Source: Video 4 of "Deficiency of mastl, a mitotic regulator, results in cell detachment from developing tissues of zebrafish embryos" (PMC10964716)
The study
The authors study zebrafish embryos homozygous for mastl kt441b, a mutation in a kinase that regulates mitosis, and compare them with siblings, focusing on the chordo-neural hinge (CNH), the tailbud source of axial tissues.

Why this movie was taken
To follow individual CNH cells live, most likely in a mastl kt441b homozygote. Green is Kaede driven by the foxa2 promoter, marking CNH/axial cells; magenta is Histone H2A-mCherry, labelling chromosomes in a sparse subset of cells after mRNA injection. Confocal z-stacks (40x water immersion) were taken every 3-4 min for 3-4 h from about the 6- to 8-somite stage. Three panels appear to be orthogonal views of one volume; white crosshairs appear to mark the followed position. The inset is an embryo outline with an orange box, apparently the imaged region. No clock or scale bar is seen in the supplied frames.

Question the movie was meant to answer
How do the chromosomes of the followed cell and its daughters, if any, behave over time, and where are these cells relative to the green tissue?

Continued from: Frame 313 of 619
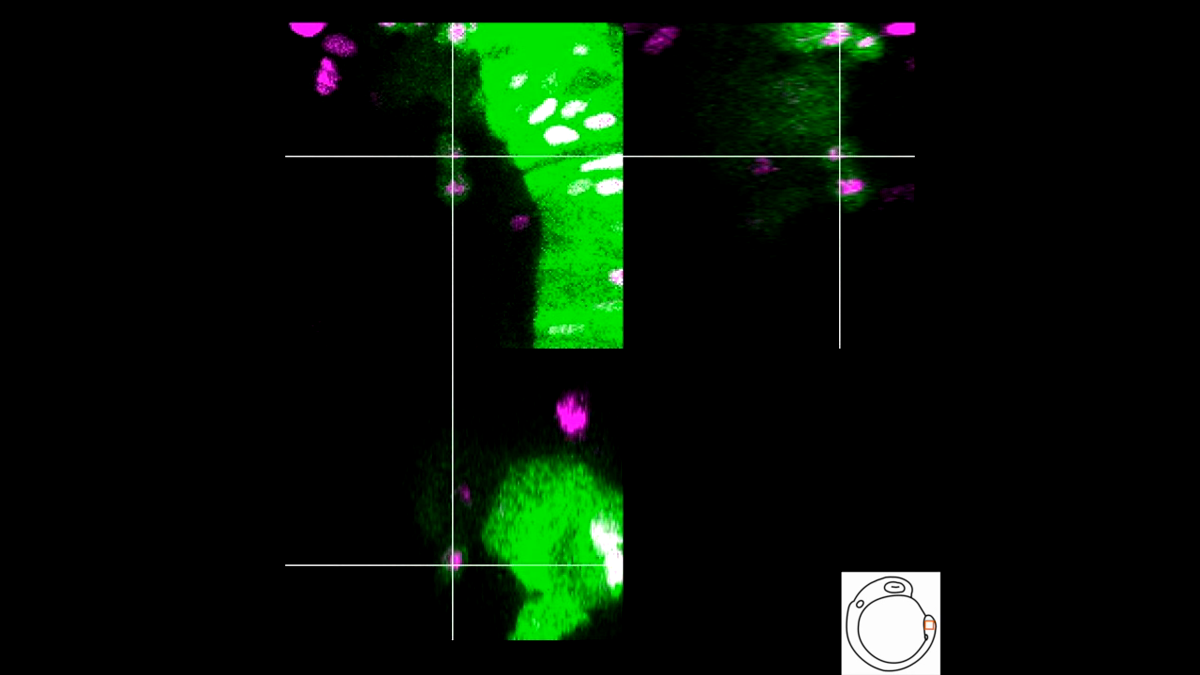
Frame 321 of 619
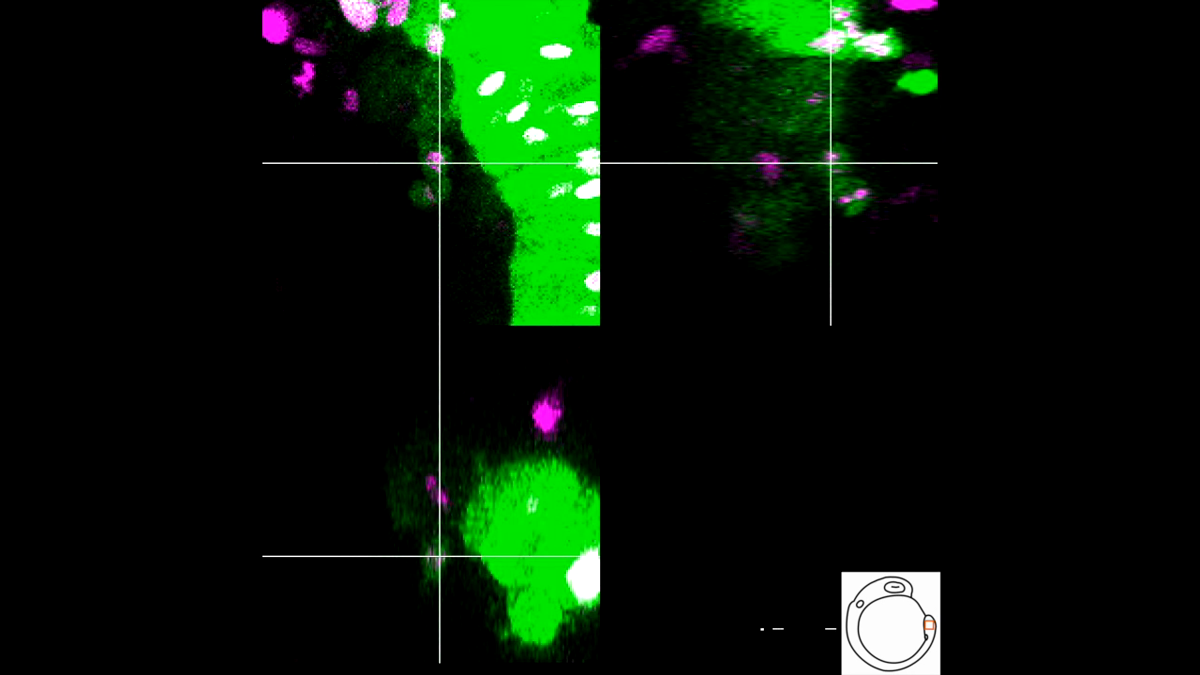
The two probable daughters have stopped converging. Their chromatin bodies keep almost the same spacing, and both shift with the CNH nuclei as a block when the imaged field is reframed, so this displacement is mostly stage movement, not crawling. The pair still lies just outside the dense CNH domain.

The partner cell changes most. In the side view its single, larger chromatin body now appears as two small pieces within one Kaede-positive area, and in the main view the Kaede around it forms two rounded lobes with a thin chromatin streak between them. One of these lobes lies where Kaede filled the space between the two cells a step earlier, so it may be the same process or bridge cut across. A nucleus in unequal lobes after faulty segregation, a blebbing dying cell or two touching cells would look similar. Reframing changes how the section crosses the cell, so one step of two-piece chromatin is not evidence that the nucleus has fragmented.

The crosshair cell's chromatin looks fuller in the main view but stays small in the side views, so this is probably a different optical section rather than decondensation.

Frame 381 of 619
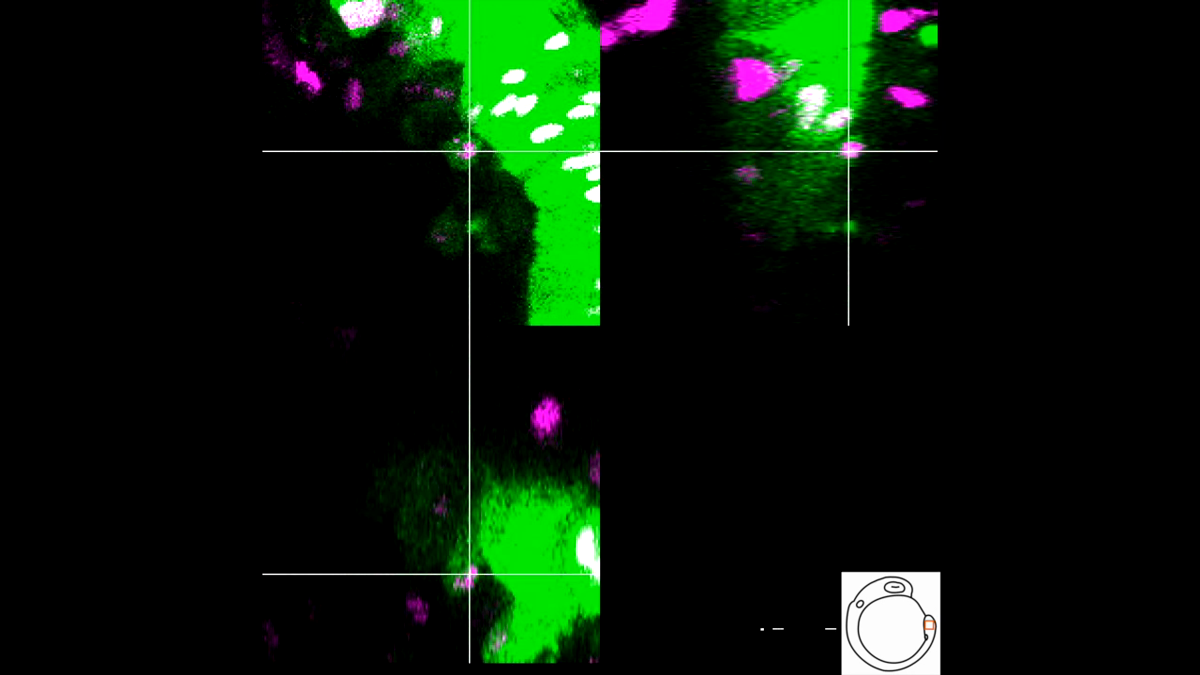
The two probable daughters are moving apart again, which undoes their earlier reunion and makes fragments inside one intact cell less likely. Their spacing roughly doubles. The partner falls back along the domain's flank a little at a time, while the crosshair cell first follows it, then reverses by nearly a nuclear width in one imaging step and shifts sideways toward the CNH. The axial nuclei barely move meanwhile, so both cells are moving relative to them. A reversal that abrupt fits crawling, or recoil if a strand between the cells gave way, better than smooth shear alone. The crosshair cell now nearly abuts dense Kaede tissue, but its own halo remains faint; nothing shows it joining the domain.

The partner's two chromatin pieces soon appear as one body, which fits a changed section rather than a fragmented nucleus. Its later disappearance in the side view is the section leaving it, because the main view still shows speckled chromatin there. The extra Kaede lobe beside it probably belongs to a neighbour, since a second nucleus briefly appears nearby, though blebbing remains possible. The crosshair cell's chromatin looks brighter and fuller but stays compact and uneven, with a small separate speck: possibly a missegregated fragment or early death, not a clear return to interphase.

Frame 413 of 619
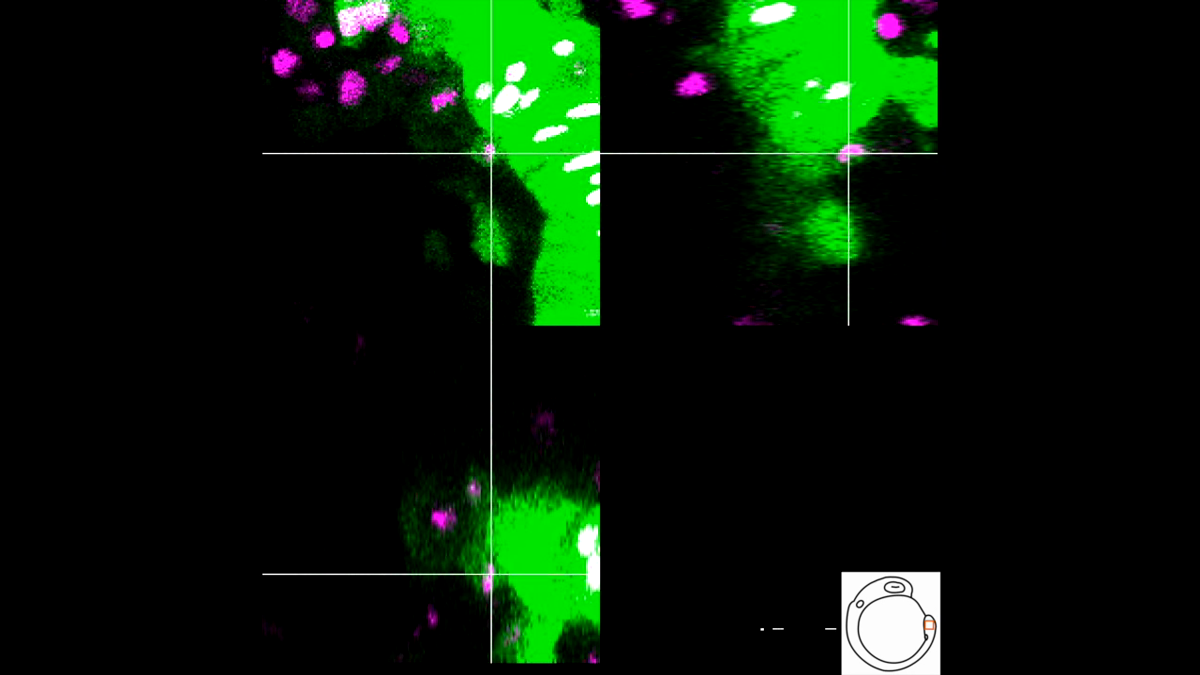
The probable daughter at the crosshairs is settling against the flank of the CNH domain. It closes roughly one nuclear width on the domain in a few imaging steps while the axial nuclei hardly shift, so the approach is the cell's own displacement; crawling or squeezing by the looser tissue around it could cause it. All three views now place it at the dense Kaede edge, but none shows it integrated among the axial cells.

Its chromatin remains one small, compact body, flattened along the border. The small speck noted earlier is no longer distinct, weakening the case for a separate fragment. Pressure at the border could flatten a nucleus, but its persistently small size also fits an unequal chromatin share or early death.

The partner is left farther behind; its speckled chromatin vanishes from the main view only at the end, by leaving the plane: a companion movie of the same embryo still shows it whole at this stage. The Kaede lobe beside it now looks cell-sized and rounded in two views, without visible H2A-mCherry. This favours a neighbour that lacks the sparse label over a bleb.

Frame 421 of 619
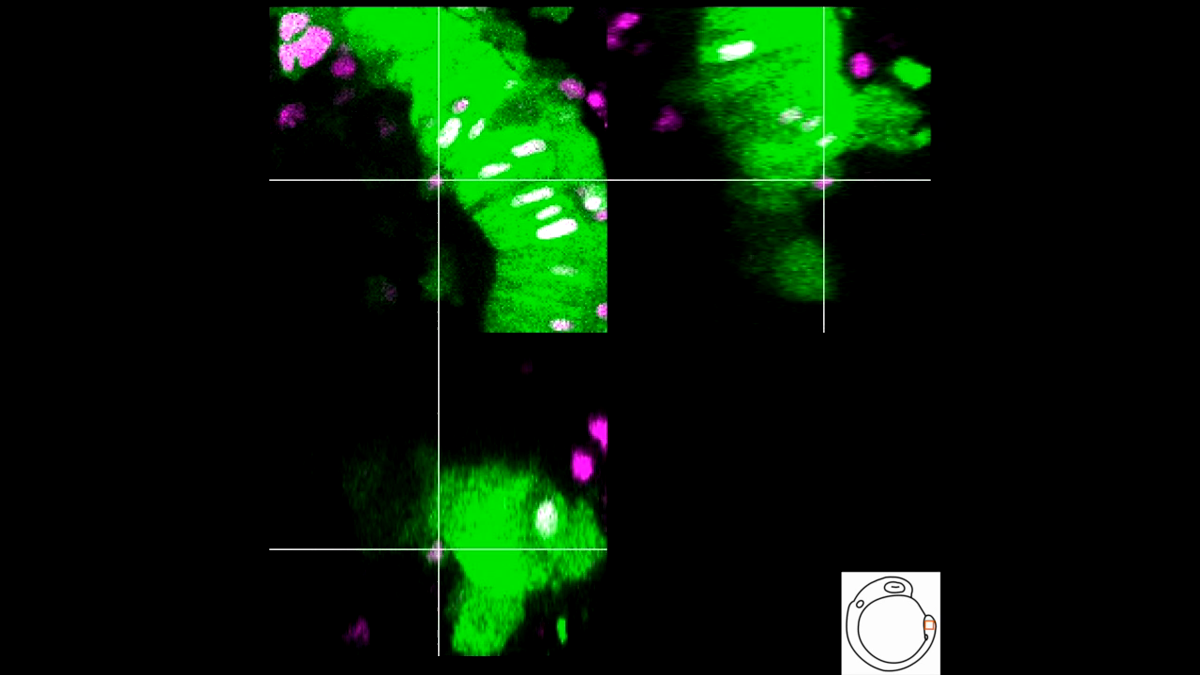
The probable daughter at the crosshairs has not moved into the CNH domain. It shifts with the neighbouring axial nuclei as a block, so nearly all its displacement comes from whole-tissue or stage movement. Kaede looks dimmer across the field, almost certainly a display or detection change, and this lower signal shows the cell just outside the dense border, within its own faint halo. My last note's account of it settling against the flank therefore holds only as close contact, which the earlier saturated Kaede may have exaggerated. Its chromatin remains one small, compact body, with no sign of expanding into a normal interphase nucleus.

Speckled chromatin reappears in the trailing faint Kaede halo. If this is the partner, its earlier disappearance was loss from the plane, not destruction. It lags slightly farther behind.

Inside the domain, transversely flattened nuclei are stacked between thin Kaede-poor seams, probably forming notochord cells. The probable daughter shows neither this shape nor this alignment.

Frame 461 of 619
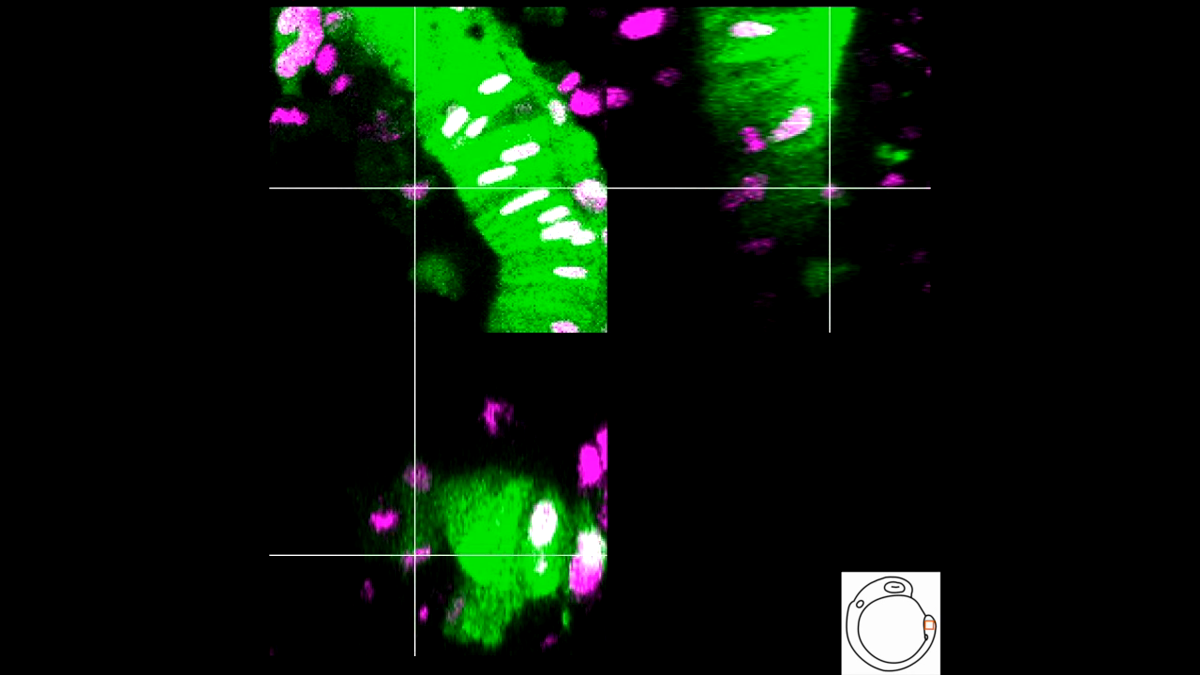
The probable daughter at the crosshairs is losing its close contact with the CNH domain. It first shifts with the axial nuclei, then drifts outward, moving about half a nuclear width in the last step while they stay still, leaving a Kaede-poor gap. That relative movement could be crawling or local shear in looser tissue; a changed depth may exaggerate it. It argues against progressive entry into the axis.

Its chromatin changes from a compact spot to a broader, irregular, slightly lobed mass. Many nuclei brighten together midway, so part of this probably reflects stronger H2A-mCherry detection, which also weakens my earlier emphasis on its small size. Partial decondensation, a lobed nucleus after missegregation or early fragmentation all remain possible; no new division is visible.

The partner's speckled chromatin disappears from the main view despite the brighter label, probably by leaving the plane. Ragged chromatin bodies now visible beside the CNH cannot be assigned to it. Within the domain, flattened nuclei keep their stacked order, consistent with notochord assembly continuing without this cell.

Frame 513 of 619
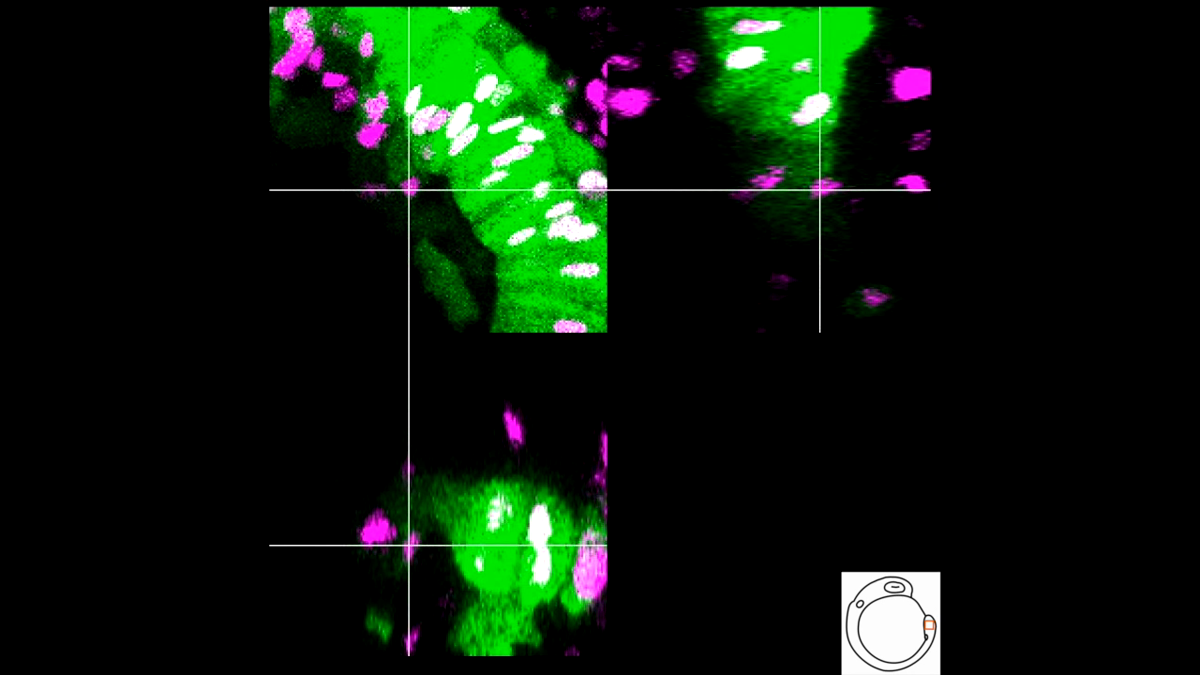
The probable daughter at the crosshairs stays just outside the dense CNH domain, a Kaede-poor gap still beside it, and shows no sign of joining the axis. Its chromatin becomes rounder and keeps about the size it had already reached, small beside its neighbours but neither shrinking back to a spot nor breaking up. With H2A-mCherry still displayed brightly, that could be a modestly decondensed nucleus or simply a better-detected one; it gives no support to a nucleus collapsing in death. The dim chromatin now beside it in the main view is probably the edge of a nucleus already present at another depth, not a new sister. Many flattened nuclei appear together inside the domain, which points to a change of optical section rather than a burst of division.

The faint Kaede cell trailing along the flank changes most: it goes from rounded to angular to spindle-shaped, lying along the domain border over several steps. Cell spreading, migration or tissue shear could stretch it, although sectioning may exaggerate this. Living cell behaviour now seems likelier than an apoptotic bleb. One side view later shows chromatin in a faint Kaede halo near this cell but deeper. That is probably the lost partner, because a companion movie that follows it in the same embryo places it at about this depth and level; the spindle cell's own nucleus is the alternative.

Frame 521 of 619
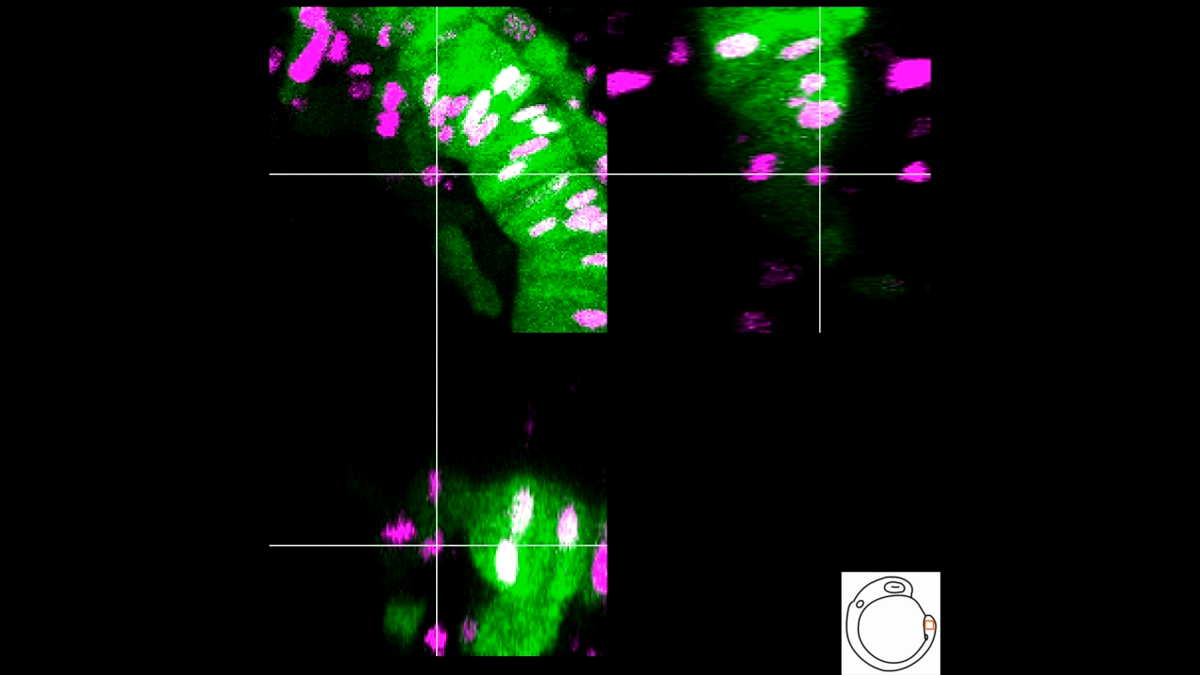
The probable daughter at the crosshairs keeps its place just outside the CNH domain. It travels with the axial nuclei and the faint spindle-shaped cell as nearly one block, so this is mostly whole-tissue or stage drift, with no sign of the cell crawling or joining the axis.

In the main view its chromatin looks rounder, fuller and speckled, but it stays small in both side views, so a different cut through the nucleus explains this better than decondensation. A tiny separate chromatin speck appears beside it, on the side facing the axis. That could be a micronucleus from a missegregated chromosome, an apoptotic fragment or a neighbour's edge. An earlier speck here did not last, so I would not count this one yet.

Kaede again dims across the field, probably through detection or display, revealing transversely stacked axial cells with their nuclear order preserved. The deeper chromatin in a faint Kaede halo fades, probably as the section leaves it, so its owner remains unresolved.

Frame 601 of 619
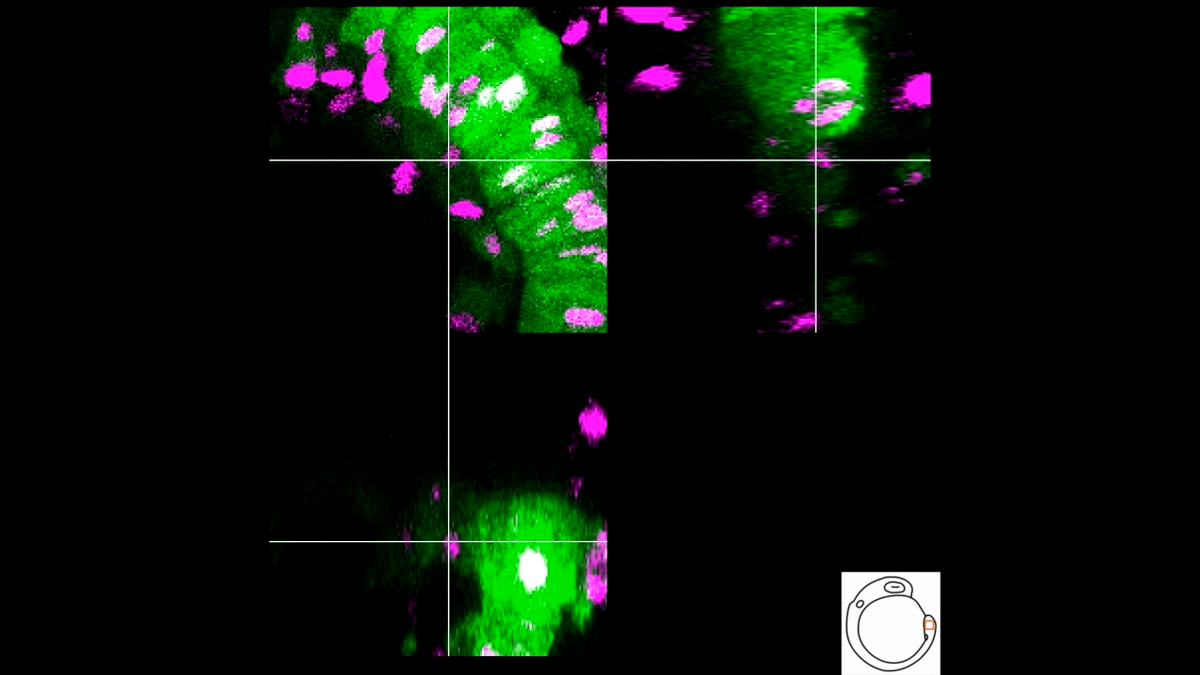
The probable daughter at the crosshairs is again drawing closer to the CNH domain without joining it. It shifts gradually toward the axis while the nearest axial nuclei stay almost still, so the Kaede-poor gap narrows in two views. Because it has closed and reopened this gap before, jostling by looser tissue or back-and-forth crawling fits better than directed entry. It still shows neither dense Kaede nor a flattened, stacked nucleus.

Its chromatin stays small and becomes dimmer and more irregular while many neighbouring nuclei remain bright. Gradual nuclear breakdown, or label from a small, unequally inherited chromatin share, could explain this; a section grazing the nucleus could too. The tiny speck does not remain distinct, so I would not call it a micronucleus.

The spindle-shaped cell briefly looks two-lobed, then fades, while several chromatin bodies appear along the flank. That is mostly a changing optical section, so none can be assigned confidently to the lost partner.

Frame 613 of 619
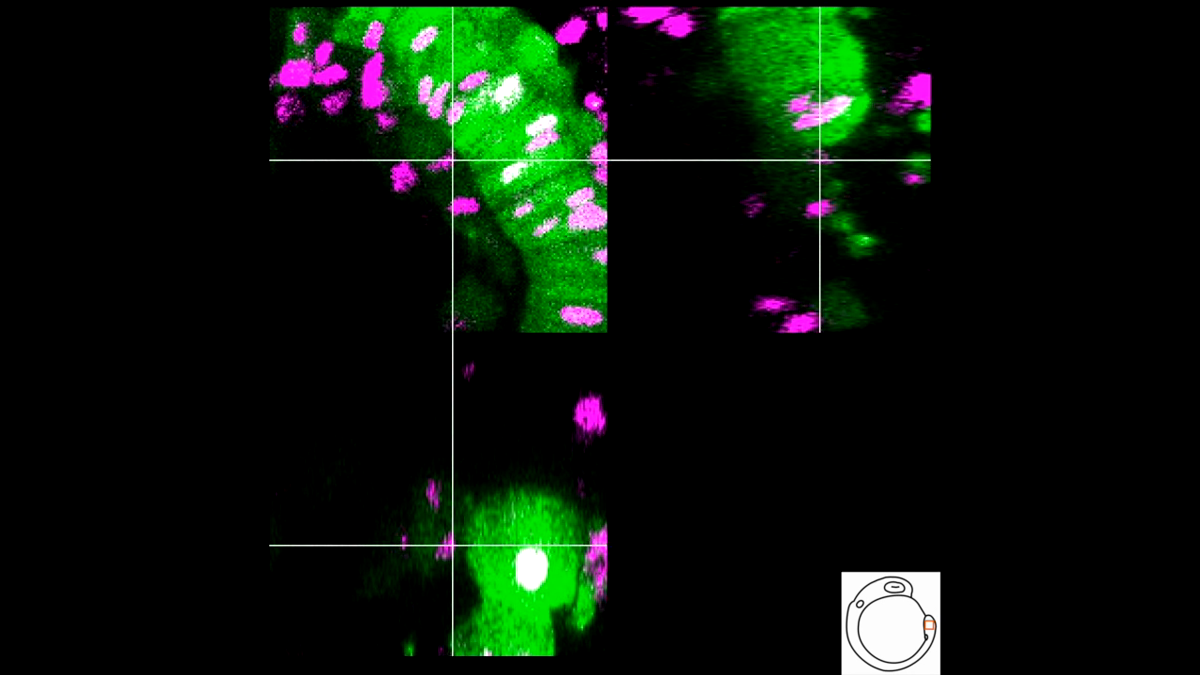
The probable daughter at the crosshairs still has not joined the CNH domain, and its recent approach has stalled or slightly reversed. In a single imaging step its chromatin shifts outward by more than the nearby axial nuclei move, leaving a Kaede-poor gap in the main and lower views. This again fits jostling in looser tissue or back-and-forth crawling rather than directed entry.

Its chromatin changes from a small lump to a thin, oblique streak. The near-loss of signal in one side view is probably not nuclear breakdown, because the crosshairs now graze its edge and the lower view still shows a compact body. This weakens my last reading of dimming as gradual breakdown. Flattening or rotation explains the streak; continued shrinkage remains possible, but no new division is visible.

Small bright Kaede lobes now lie along the flank in the side view, either cell processes cut across or blebs. Axial nuclei keep their stacked order, so the axis holds its organization without this cell.

